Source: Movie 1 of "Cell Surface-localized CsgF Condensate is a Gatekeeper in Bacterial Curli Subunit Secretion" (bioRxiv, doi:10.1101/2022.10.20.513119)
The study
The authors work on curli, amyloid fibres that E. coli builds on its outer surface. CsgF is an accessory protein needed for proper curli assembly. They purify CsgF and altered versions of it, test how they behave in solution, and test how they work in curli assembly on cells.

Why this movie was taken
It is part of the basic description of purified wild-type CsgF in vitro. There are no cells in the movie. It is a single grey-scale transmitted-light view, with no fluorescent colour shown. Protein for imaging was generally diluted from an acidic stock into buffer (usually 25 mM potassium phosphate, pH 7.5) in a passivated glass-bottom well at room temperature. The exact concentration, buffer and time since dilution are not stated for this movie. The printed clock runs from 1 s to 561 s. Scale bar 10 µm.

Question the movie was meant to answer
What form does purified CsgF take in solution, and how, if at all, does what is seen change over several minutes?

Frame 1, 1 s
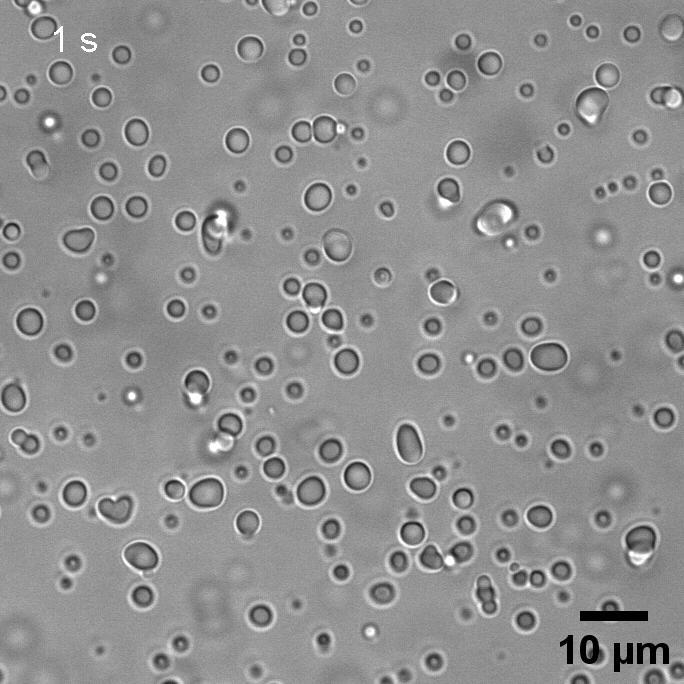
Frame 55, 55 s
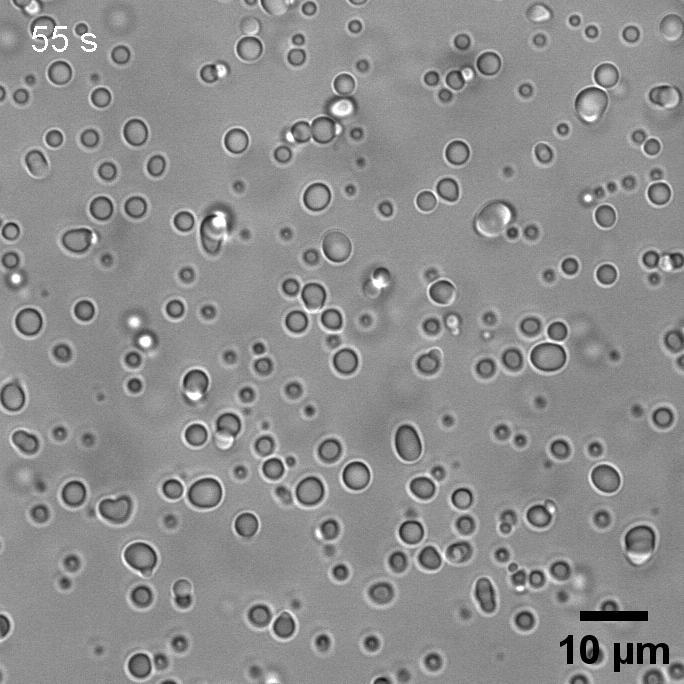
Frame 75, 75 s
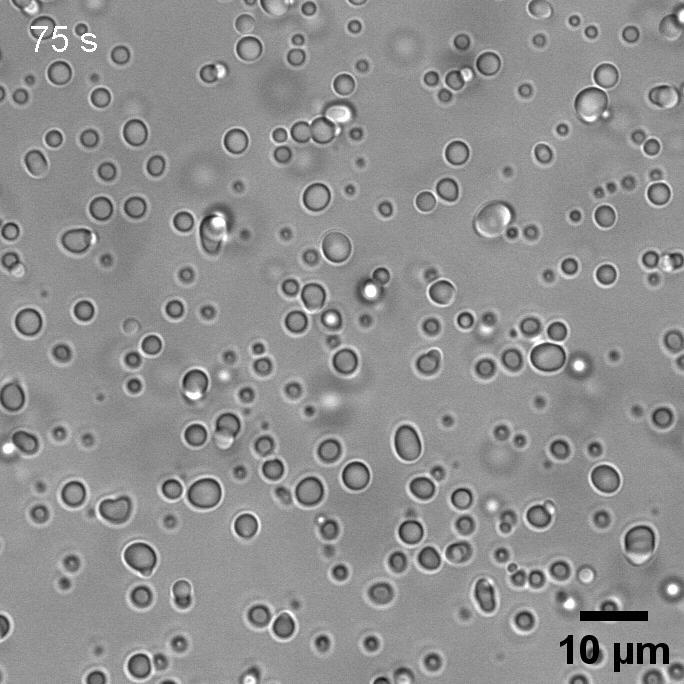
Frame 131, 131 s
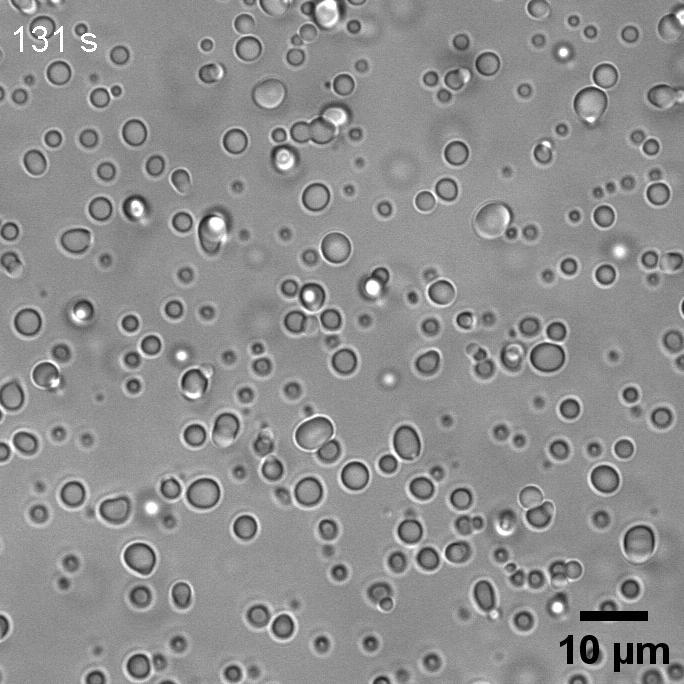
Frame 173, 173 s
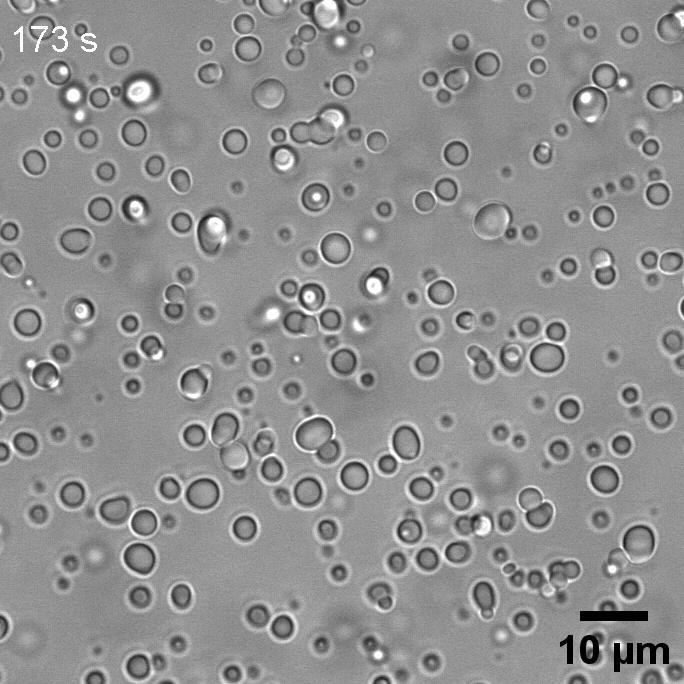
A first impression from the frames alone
The barrier to fusion belongs to each contact, not to a droplet as a whole. Seen: the large upper-right droplet lies against its neighbour for the whole movie without joining, yet late in the movie that neighbour absorbs a small bud and becomes a pear. In the central cluster, two lower droplets become one oval between about 193 and 257 s, while a bright line to another neighbour persists to the end. Inference: a droplet that can fuse at one side and not at another has not simply hardened all over. Film drainage, a rare rupture event, or a true gap at that contact fits better. Small partners may also cross the barrier sooner. This is a useful internal control against global ageing, which the background does not mention.

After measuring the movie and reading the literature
Fusing droplets can still spare one neighbour
In two small groups of CsgF protein droplets, droplets that stayed separate from one neighbour merged with others, so they had not simply hardened; whether a surface barrier or just a small gap kept the neighbours apart is not settled.

What is missing comes first: without a z-stack or a way to push droplets together, this movie cannot show that any two unfused droplets truly touch, and no second movie was available.

What is seen is a small internal control. I followed four long-lived separate contacts. In two, both partners merged with something else while a dividing line stood between them. At upper right, the smaller drop took in a landed droplet and then a bud, becoming a pear, and the larger drop took in another. In the centre, the oval formed from two droplets by about 257 s, and the drop above it merged on its left. Those drops had not set hard all over. In the other two contacts no completed fusion elsewhere was seen while the contact lasted, so they do not test this.

The count shrinks further. The upper-right pair drew together from 6.0 to 4.0 px; its bright line vanished and the remaining dark line was fading when the movie ended, as the bud's did on fusing. It may have been open for much of the movie and fusing at the end. Only the central contact, 1 of 4, is a clean case.

Is anything holding that contact apart? Its separation stayed at 6.0 px from 441 to 553 s. The side of each drop facing the other is flattened: curvature is 0.36-0.52 of the rest for the oval and 0.27-0.56 for the upper drop. Six lone drops give 0.84-1.00 in their flattest sector, and pair 7 gives 0.80-1.03. Pair 6 flattens as well, to 0.53 in its small drop. So some neighbours behave as if pressed, whereas pair 7, unchanged for more than 500 s, looks like a plain gap, roughly 0.4 µm by a crude optical model. Against pressing, the upper central drop became less flat with time, pair 6 was going out of focus, and a drop beside a defocused neighbour also measured 0.67. Pinning on the glass could leave the same flat edge.

I infer a mixture: slow liquid droplets held on glass, some separated by gaps and some perhaps by a thin film. The mechanism is untested. The first reader's general rule, that the barrier belongs to each contact, is wider than one clean case allows.

The paper says only that droplets fused, and that FRAP does not show hardening by 20 hours. Figs 2C and 4E show unfused neighbours without comment. The nearest paper opened, PMC11788481, simulates arrested fusion as a property of the material. What remains new is modest: one cluster worth a z-stack.

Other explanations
1. Film drainage or rare rupture at every unfused contact. For: flattening at 2 of 3 contacts tested, beyond 6 lone drops and pair 7. Against: pairs 1 and 7. About 20% as the general rule; about 50% for the cluster contact.
2. Gaps only, with pinning on the glass or height differences making apparent contact. For: pair 7; the movie is one focal plane. Against: flattening in cluster and pair 6; pinning could still give it. About 17%.
3. Uniform hardening. Against: both partners fuse elsewhere in 2 of 4 contacts; the oval rounds, aspect ratio 1.22 to 1.09; FRAP recovery. About 3%. It is not tested for pairs 6 and 7.
4. Slow fusion mistaken for refusal. Internal lines last about 100 s or more in merging pairs. About 60% for pair 1 after 449 s.
5. Small partners cross sooner (first reader's suggestion): not tested; large landed drops also fuse.
6. Optical halo flattening. Against: pair 7 shows little with the same halo overlap. Not excluded for the defocused pair 6; a drop beside a defocused neighbour also gave 0.67.
7. Display or splice artefact: no abrupt frame-difference jump.

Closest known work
Nearest opened: PMC11788481 (passages), simulated condensates that stay as many droplets because fusion is kinetically arrested. Same: lasting neighbours. Differs: simulation; arrest follows from the material, not from one interface. Left as new: only that in this CsgF movie both partners of a separate contact fuse elsewhere (2 of 4 contacts, 1 clean).
PMC10133297 (journal version, passages): same movie statement; adds CsgF-deltaC fuses at a similar rate.
PMC11053090 (passages): surface charge could stabilise condensates against fusion; no contact-level test.
PMC8514506 (passages): fusion in 0.03-1.8 s at 3 µm radius; here shapes take minutes, on glass.
PMC11243323 (passages): slow coalescence of millimetre drops at liquid interfaces.
Not opened, abstracts only: PMC8924231, PMC11140758. Delayed coalescence of drops is established emulsion physics (background knowledge).

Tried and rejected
Automatic census of waits: detection gave spurious circles and false pairs, so no rates. Fixed-axis numbers for pair 1 and cluster were upset by drift of shapes and debris; replaced by a check. Contour of pair 1's large drop at 241-361 s followed a landed drop; growth not claimed. Oval internal-line profile too noisy; judged by eye. One "lone" control drop proved to have a neighbour and was removed. The earlier idea that gaps explain most contacts was narrowed after the facet control found flattening in pair 6 as well. Curvature in a check (oval facing side 0.32 to 0.21 per µm, 441-553 s) is not a monotonic trend: it rose 0.18 to 0.32 from 257 to 441 s first.

